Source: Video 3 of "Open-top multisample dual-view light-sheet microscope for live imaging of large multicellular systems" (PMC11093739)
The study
The authors build a light-sheet microscope with two opposing detection objectives, two illumination objectives and an open-top multiwell sample holder, and test it by filming large living samples such as organoids, gastruloids and the cnidarian Hydra over long periods.

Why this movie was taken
It is a demonstration of long multiposition imaging of whole animals. Newly formed spheroids cut from adult Hydra are filmed as they regenerate; no drug treatment is mentioned. The animals express ecto[β-act::RFP], a red fluorescent reporter of the ectoderm (outer cell layer), shown in greyscale. Three samples appear side by side. Each frame is a maximum intensity projection of a 3D stack, so depth is flattened. The printed clock (hh:mm:ss) runs from 00:00:00 to 67:10:00; with 404 frames this works out to about 10 min per frame. Scale bar 100 µm. The Hydra species is not stated in the text available.

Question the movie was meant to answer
How do the shape, movement and reporter signal of each piece change over time, and how similar are the three samples?

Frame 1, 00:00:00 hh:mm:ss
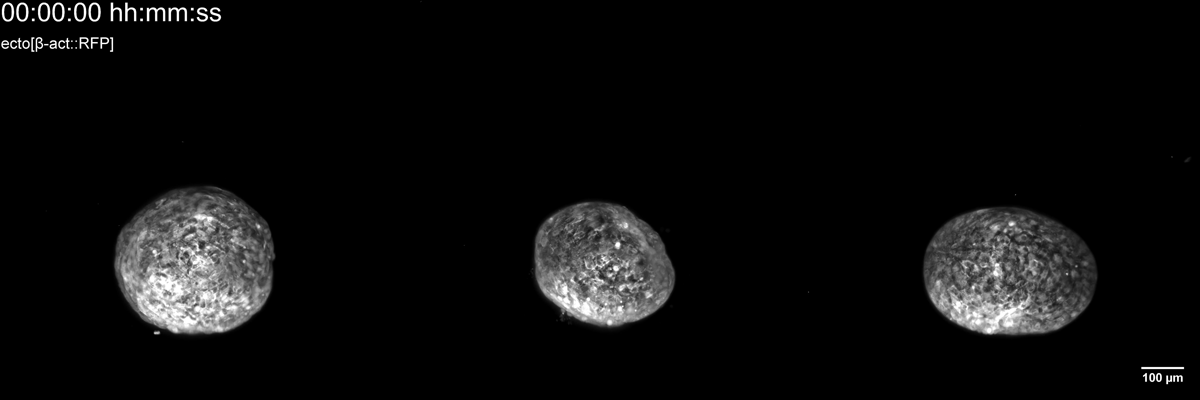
Each sample is a piece of adult Hydra body wall rebuilding a whole animal. The wall has two epithelial layers, ectoderm outside and endoderm inside, separated by an extracellular matrix, the mesoglea. Both layers consist of epitheliomuscular cells: in intact polyps, ectodermal muscle processes run along the body axis and endodermal ones run around it. Stem cells and stinging cells sit among the epithelial cells. The RFP marks the ectoderm, so it reports where that layer lies and how it deforms, not cell fate.

From other work, an excised piece folds and seals into a hollow ball. Its cavity takes up water osmotically, swells and periodically ruptures, while inherited polarity, Wnt signalling at the future head and muscle alignment guide formation of a new axis. The movie can test how closely three pieces follow that course.

All three pieces have already rounded up, with ectoderm covering the visible surface and no open wound in view. They are about 300–400 µm across, and none has tentacles or a recognisable head or foot. One is nearly round, while the smallest and the third are more oval, perhaps through incomplete rounding or retained axis. Ectodermal signal is mottled; the dark gaps are probably vacuoles or unlabelled interstitial-lineage cells. Whether a cavity has formed cannot be told from this projection.

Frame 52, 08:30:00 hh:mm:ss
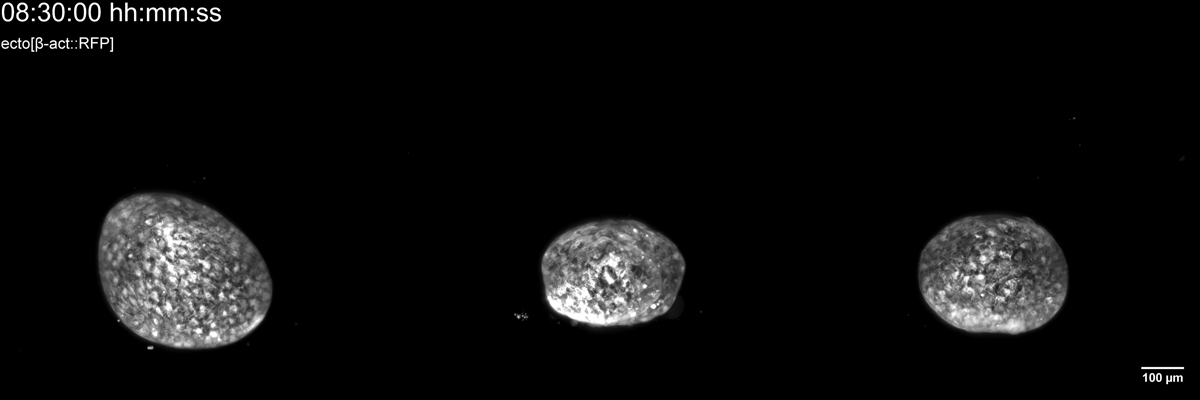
The pieces are behaving as closed, contractile epithelial shells that swell and shrink, but none has built a recognisable head or foot yet. The clearest case is the middle piece. It sheds one or two small round bodies in the first two hours, probably damaged or surplus cells being cleared. It then smooths and swells slowly before losing 28% of its projected area within ten minutes (07:10–07:20), its length falling from about 430 to 350 µm, and it stays small to 08:30. Slow swelling ended by sudden, lasting collapse fits a cavity inflating by osmosis and then rupturing. No opening is visible, and the faint material beside its lower edge was already there before the collapse, so it is not evidence of expelled contents.

The third piece loses almost a fifth of its area between 01:40 and 02:00, shortly after a small round body appears beside it, and is flatter by 02:50. This could be another rupture, and its initial oval need not mark a lasting axis. The first alternates between round and oblique outlines and ends egg-shaped and somewhat larger, probably reinflating or contracting along one direction. Its ectodermal cells become individually clearer, perhaps as the layer stretches and orders itself. The samples share this pulsing but not its timing.

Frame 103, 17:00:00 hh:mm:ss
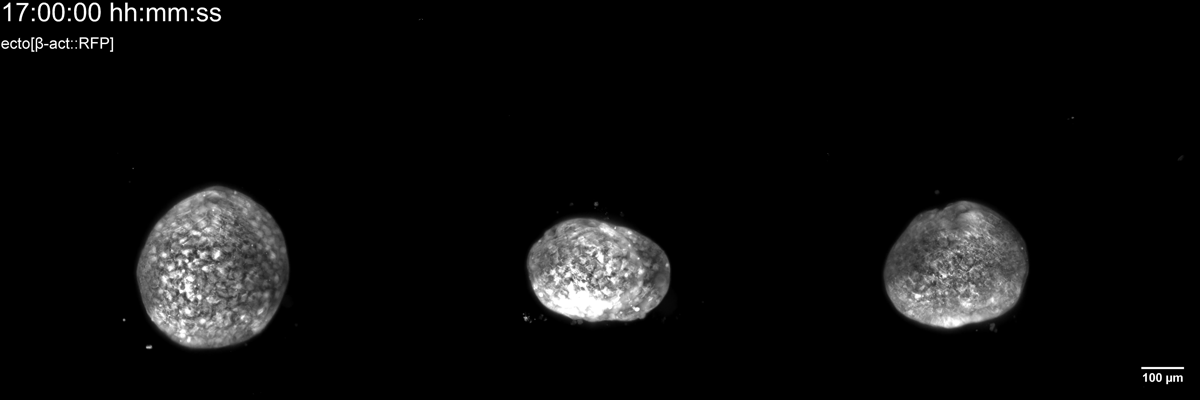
The first and middle pieces both go through loss-and-refill cycles on top of muscle contractions. The first broadens to about 450 µm by 10:00, then loses 22% of its projected area between 11:10 and 11:20 and becomes a compact ball with a few specks beside it. A rupture that vented the cavity would explain this, although no opening is visible. It then bulges on one side, becomes wedge-shaped at 14:10, fills out into an oblique oval by 15:40 and stands upright at 17:00. Such changing long directions suggest contraction waves or turning rather than a settled body axis. Fine parallel streaks in its ectoderm could be aligning muscle processes, but folds would look similar.

The middle piece stays small and lumpy but repeats a saw-tooth: it shrinks within ten minutes after 09:50, 12:00, 14:00 and 16:40, by about 12–20% each time, and regains most of the loss over the hours between. A gradual rise and abrupt fall every two hours or so fits an osmotically filled cavity that keeps rupturing at a low volume and resealing. In other Hydra spheroids, swelling and collapse are driven by osmotic influx and tissue rupture (PMC11925399).

The third rounds up at 12:40, flattens again, then is notched at 17:00, probably by local contraction. None has a recognisable head, tentacles or foot.

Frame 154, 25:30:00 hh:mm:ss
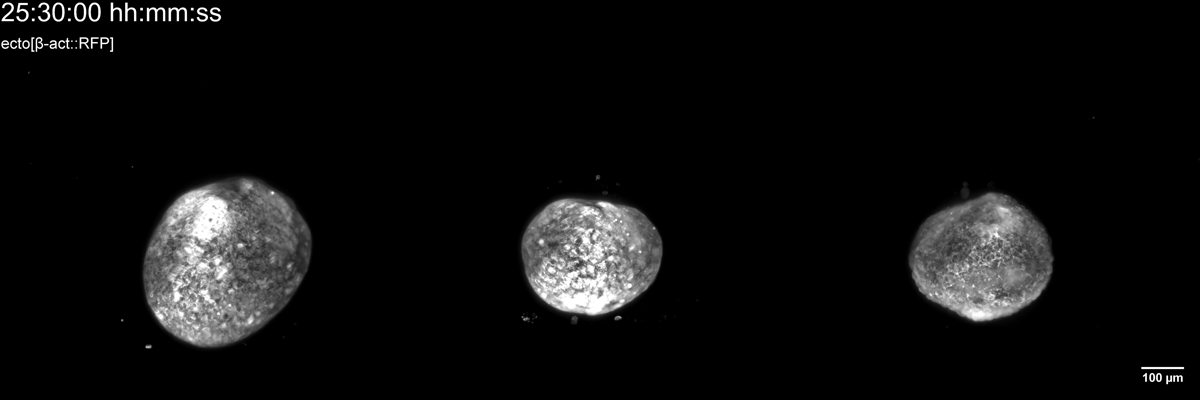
The first piece now gives the best evidence so far for rupture. It stretches obliquely to roughly 560 µm around 18:00, swells, and stretches again to about 600 µm at 21:10. Then, between 22:20 and 22:30, it loses 22% of its projected area, and a cluster of small bodies sits beside one end by 22:40. That fits the cavity venting fluid and loose cells through a brief tear, though the opening is not seen. It regains some size by 25:30, probably by resealing and osmotic refilling.

Fine parallel streaks recur in its ectoderm, but their direction is not fixed. They cross the long direction at about 45° at 18:20 and 19:10, run along it at 23:20, and are indistinct in many other frames. Aligned ectodermal muscle processes, stretch folds or turning of the piece could all produce this, so the streaks do not yet show a stable body axis. A bright ectodermal patch by 25:30 may be locally contracted, thickened tissue, or a region turned into view.

The middle piece slowly becomes rounder and taller after 22:40 with no abrupt fall in this interval, so its wall is now holding fluid better. The third pulses modestly and ends pointed. None has a recognisable head or foot.

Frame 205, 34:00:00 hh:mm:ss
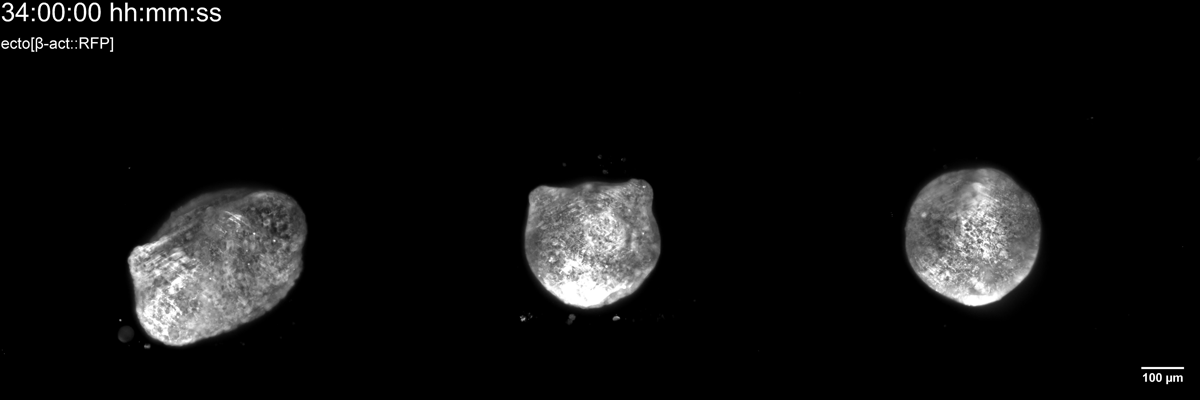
The first and middle pieces are both probably starting to build a head. In the middle piece the ectoderm flattens at one end from about 29:00, squares off at the corners by 31:00–32:40, and by 34:00 carries two distinct small bumps. Their paired position and growth over hours fit tentacle buds flanking a future mouth cone. It swells beforehand and then loses a quarter of its projected area between 30:00 and 30:10, and the corners survive that collapse, so they are not just a passing contraction. The bright opposite end might become the foot, but the lower side of every piece has been brighter since the start, so RFP cannot show that.

The first piece stretches past 600 µm at 28:30 and shrinks by about a quarter by 29:00, probably another rupture. A bright corner stands out from 29:30 and projects as a knob at 29:50, 31:50 and 34:00; it shines when it faces the viewer and dims when it points sideways, so it is one lasting structure, probably a tentacle bud. A second, pointed bump rises on the opposite flank from 31:30 to 33:40. A small body lies beside the piece from 31:30, probably shed tissue.

The third piece stretches to over 400 µm at 31:10, then rounds up again, so elongation is still reversible and no head is visible.

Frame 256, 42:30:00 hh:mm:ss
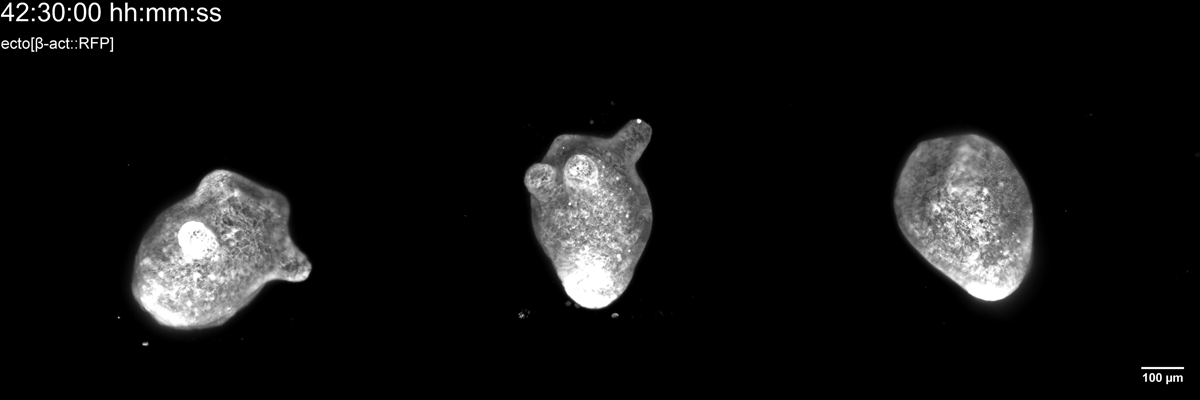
The middle and first pieces are now building heads, so the axis has become a lasting structure. In the middle piece, the two bumps persist and lengthen into tentacles, one about 100 µm long by 42:30. A third bud faces the viewer and a low dome, probably the future mouth cone, rises between them. The opposite end tapers by 36:50, like a forming foot, and the body already lengthens and shortens along this line, reaching about 460 µm at 38:40.

In the first piece, the bright knob becomes a short finger by 35:10, and the bump on the opposite flank becomes a second finger by 41:00, with a third bulge between their levels by 42:30. A head is forming at one end, but its buds are uneven: the bright first bud sits nearer the trunk than the other two. Ectodermal streaks now mostly cross the long direction, so they do not by themselves explain where this head forms.

From other work, head formation depends on an organising centre with Wnt signalling (PMC11201823), and epithelial cells move into tentacles and differentiate.

The third piece still stretches and rounds up, but its narrow bright end persists, suggesting emerging polarity without tentacles.

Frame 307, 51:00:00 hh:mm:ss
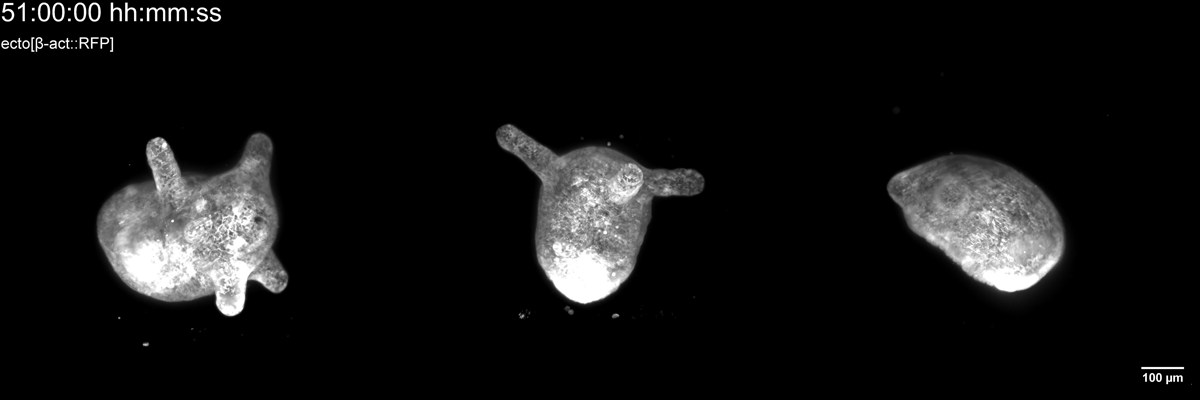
The first two pieces are turning tentacle buds into working-looking appendages, while the third is probably starting a head. In the middle piece, tentacles reach roughly 140–160 µm and change angle separately. Its body stretches and bends at 49:40, then shortens by 51:00 with the tentacles still long. Such reversible changes fit muscle now acting along a settled axis.

The first piece grows its buds into fingers and shows at least four tentacles at 51:00. Small bodies lie beside its head from about 43:50 to 46:40, perhaps cells shed or expelled there. At 48:30 it is tightly bent and one sharply edged dim area shows on its head; ten minutes later it has swung so that the head points down, bringing into view a rounded area between the tentacles, probably the mouth cone. The dim area could be a briefly opened mouth, but movement during the scan could also leave such a gap. The coarse ectodermal network there may reflect vacuolated or unlabelled cells.

The third bends into a crescent at 44:00 and rounds up by 45:20. From 46:40 a nub emerges and persists opposite its bright end; a faint ring nearby may be another bud. In all three, brighter ectoderm often lies away from the tentacles, but in the first piece it dims once that end is lifted and brightens when it is low again at 51:00, so brightness partly follows height and is weak evidence for a foot.

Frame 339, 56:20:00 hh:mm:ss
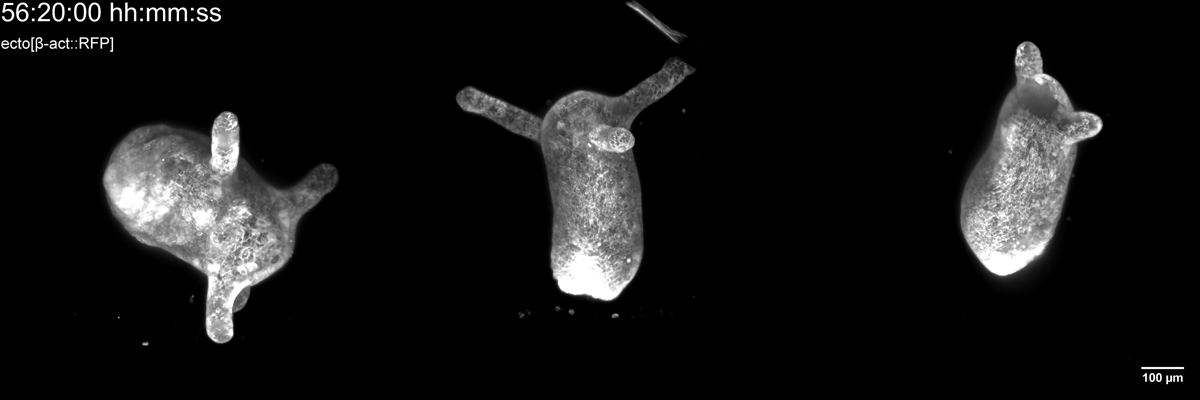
The third piece has now committed to a head, so all three samples carry tentacles. Its faint ring becomes a raised bud by 51:50, confirming it as tentacle tissue, and together with the nub it grows into fingers. One is roughly 70–80 µm long by 56:20, when the animal has turned to show the pair flanking a dim, smooth, sharply edged area. This could be the young mouth cone or an open mouth, but it lacks the fine cell texture of the trunk, so movement during the scan may also have left the surface unrecorded. The persistent bright end lies opposite, so the polarity suggested earlier has held.

The middle piece already moves like a small polyp. Its body shortens to about 350 µm at 52:50, extends to over 500 µm at 53:40, shortens by 55:30 and extends again, while its tentacles reach about 200 µm. Its bright end stays nearly in place as the head swings and looks blunt at 56:20, perhaps a foot gripping the substrate.

The first piece changes less: its tentacles lengthen modestly. Its aboral bright patch is reduced to scattered areas by 52:50, with that end still lifted above the head, so height as well as cell state probably sets its brightness.

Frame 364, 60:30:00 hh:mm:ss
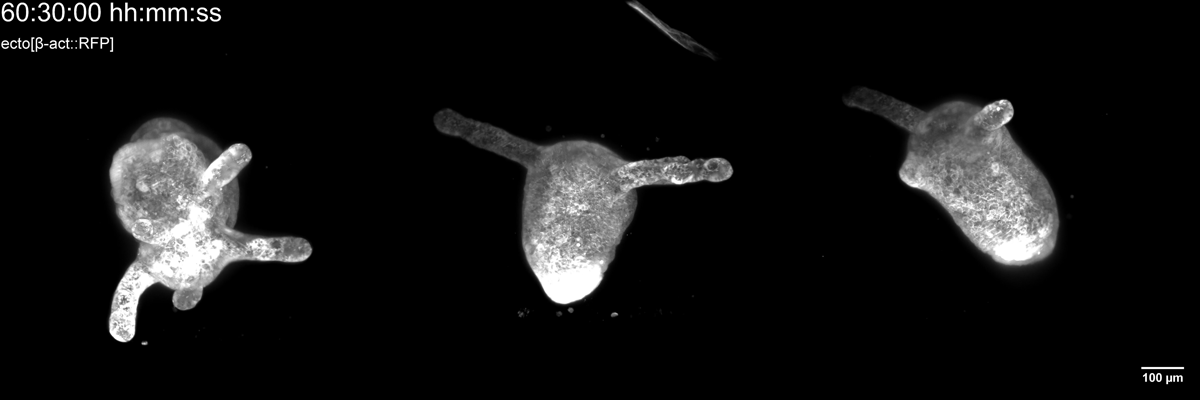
All three animals now behave as polyps moving on an established axis, probably with ectodermal muscle processes shortening the body and endodermal ones lengthening it, paced in intact Hydra by the nerve net. The middle animal is about 410 µm long at 57:40, stretches to nearly 650 µm at 59:00, the longest so far, and is short again at about 400 µm by 60:30. Its tentacles stay extended at about 250 µm, so body and tentacles contract separately. A dim crescent crosses its head for one frame at 57:30; this could be mouth movement or a gap left by motion during the scan.

The third animal swings its head and bends repeatedly, and at 60:10 it stretches to about 700 µm before contracting to about 455 µm within ten minutes. Its bright end, like the middle animal's, shifts only within about 100 µm while the head sweeps much further. This pivoting suggests a gripping foot in both, although attachment itself is not visible. One tentacle reaches almost 200 µm, and a side nub at 60:30 may be a third bud or a foreshortened tentacle.

The first animal looks smaller at 57:00 and larger by 57:40, then folds or turns abruptly between 59:50 and 60:30. A constriction separates head from trunk, and head ectoderm brightens, probably because cells crowd together and the head now lies low; no mouth opening or expelled material is visible.

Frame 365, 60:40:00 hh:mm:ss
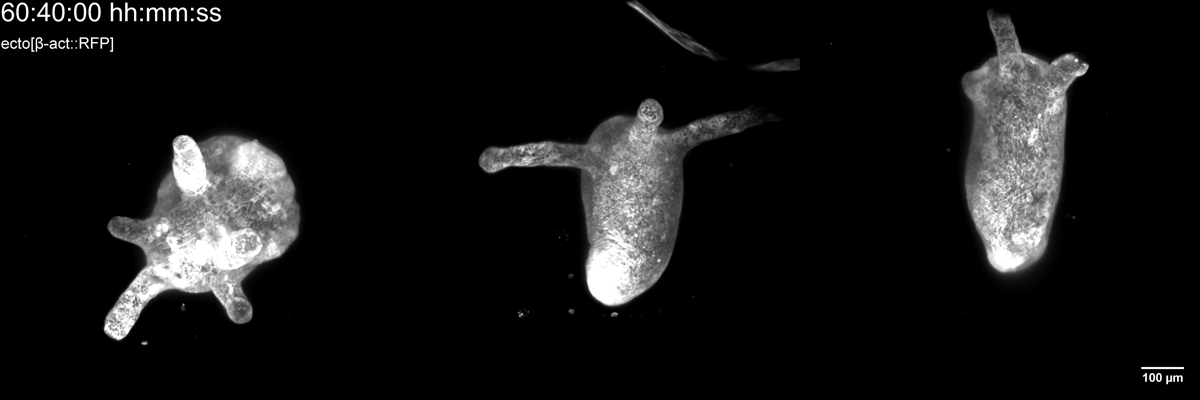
All three animals changed posture within ten minutes, too fast for growth, so muscle contraction and turning must be responsible. The middle animal extends from about 370 to 440 µm and narrows slightly, as expected if ectodermal muscle relaxes and circular endodermal muscle squeezes a fluid-filled gut. It also appears to roll about its axis, bringing a third tentacle into view and shifting the bright ectoderm to one side of the aboral end. That end moves roughly 100 µm past stationary debris, so the grip I inferred is weak or released; this foot may not yet be firmly adhesive.

The third animal swings and lengthens from about 400 to 500 µm, pivoting near its aboral end. Its side nub persists beside the head, favouring a third tentacle bud.

The first animal turns its head toward the viewer, showing probably five tentacles. The constriction is no longer evident, so it was a passing contraction or fold, not a lasting boundary.

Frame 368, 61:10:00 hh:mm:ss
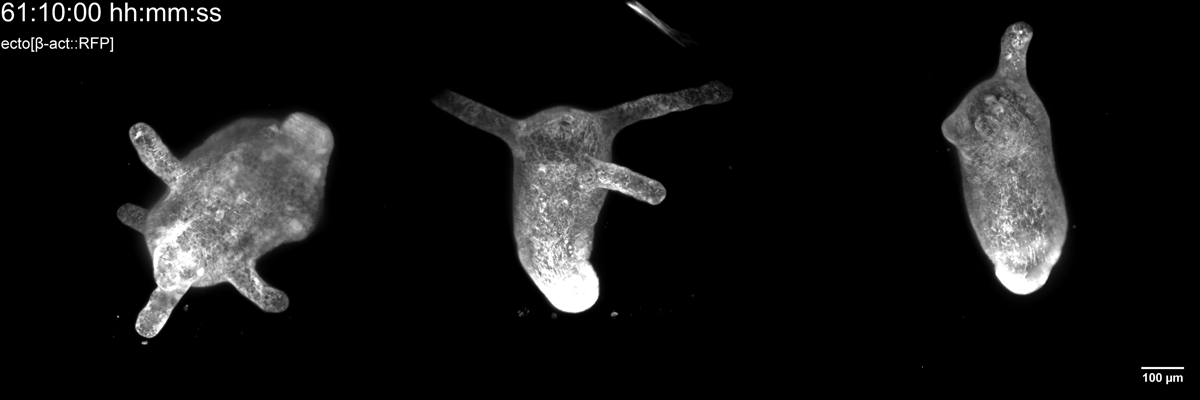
All three animals are running contract-and-extend cycles within tens of minutes, so these are muscle movements of a closed, fluid-filled tube rather than growth. The third animal shows it most clearly: it bunches into a bent ball of roughly 330 µm by 60:50, then re-extends to nearly 500 µm by 61:10. Its side nub keeps its place through this, which supports a third tentacle bud.

The first animal bulges sideways behind a deep notch, then unfolds into a long trunk of over 500 µm by 61:00. This exposes a blunt knob opposite the tentacles, the best candidate yet for its foot.

The middle animal shortens slightly and then extends. Its bright ectoderm now appears as a sharply bounded cap around the aboral end, not the one-sided patch I described, so this is probably a developing basal disc. The cap still shifts past the debris, so firm attachment remains unproven.

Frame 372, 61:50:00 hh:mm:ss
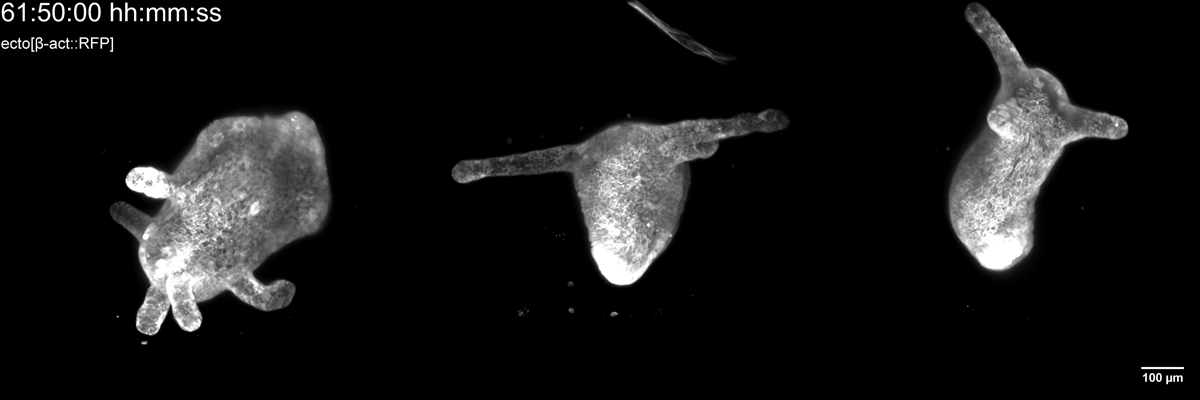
The third animal may have opened its mouth, but the evidence is weak. At 61:20 a dark, sharply edged oval about 100 µm wide appears among its tentacles, much like the dim area seen there at 56:20; by 61:30 the head has turned away and the body is shorter. In intact Hydra, ectodermal muscle pulls the sealed mouth tissue apart. However, the projected area of the body stays level from 61:10 to 61:40, so no obvious loss of gut fluid follows, and a dim mouth cone seen face-on, or movement during the scan, would look similar. By 61:50 the animal has re-extended and bent. Its side nub is now clearly a third, shorter tentacle.

The middle animal extends to over 500 µm at 61:30, then shortens and broadens within ten minutes, as expected from ectodermal muscle contraction. Its aboral cap shifts sideways and lifts away from the debris, further evidence of weak adhesion.

The first animal buckles into a lobed, then triangular trunk before becoming oval again. Its knob disappears by 61:20 and does not return distinctly here, so it could be either a passing bulge or an aboral tip that contraction hides.

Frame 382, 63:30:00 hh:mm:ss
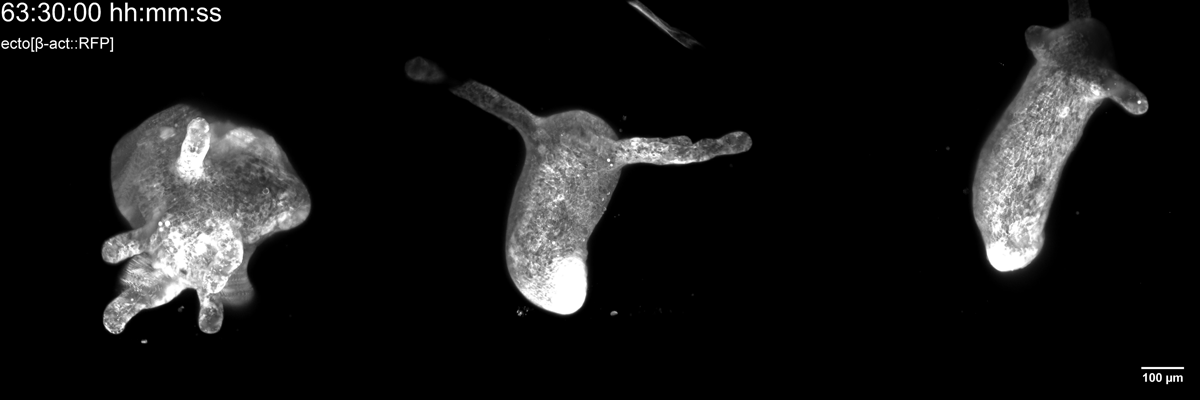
All three animals keep contracting and extending as polyps, but the first is falling behind in body form. The middle animal's trunk narrows and extends from about 410 to 600 µm by 62:40, then shortens and broadens to about 435 µm by 63:00. That exchange of width for length fits alternating endodermal and ectodermal muscle action around a fluid-filled gut. One tentacle stretches past 350 µm and retracts too, probably exploring as it would for prey. Its aboral cap wanders, so attachment still looks poor; the break in a tentacle at 63:30 is probably movement during the scan, not severing.

The third animal runs two full cycles: from about 430 µm at 62:10 to 610 µm at 62:40, back to about 440 µm within ten minutes, and out to 610 µm again by 63:30, while its aboral end stays within about 50 µm. That supports a gripping foot. At 63:30 its head is smooth, dim and blurred, probably because it moved during the scan. As the suspected mouth opening also lacked cell texture, it may have been a movement effect too.

The first animal's trunk stays broad and lobed with no bright aboral cap or stalk, although the pale knob opposite the tentacles shows again at 62:00 and 62:50. By 63:30 it turns its bright head, ringed by short tentacles, toward the viewer.

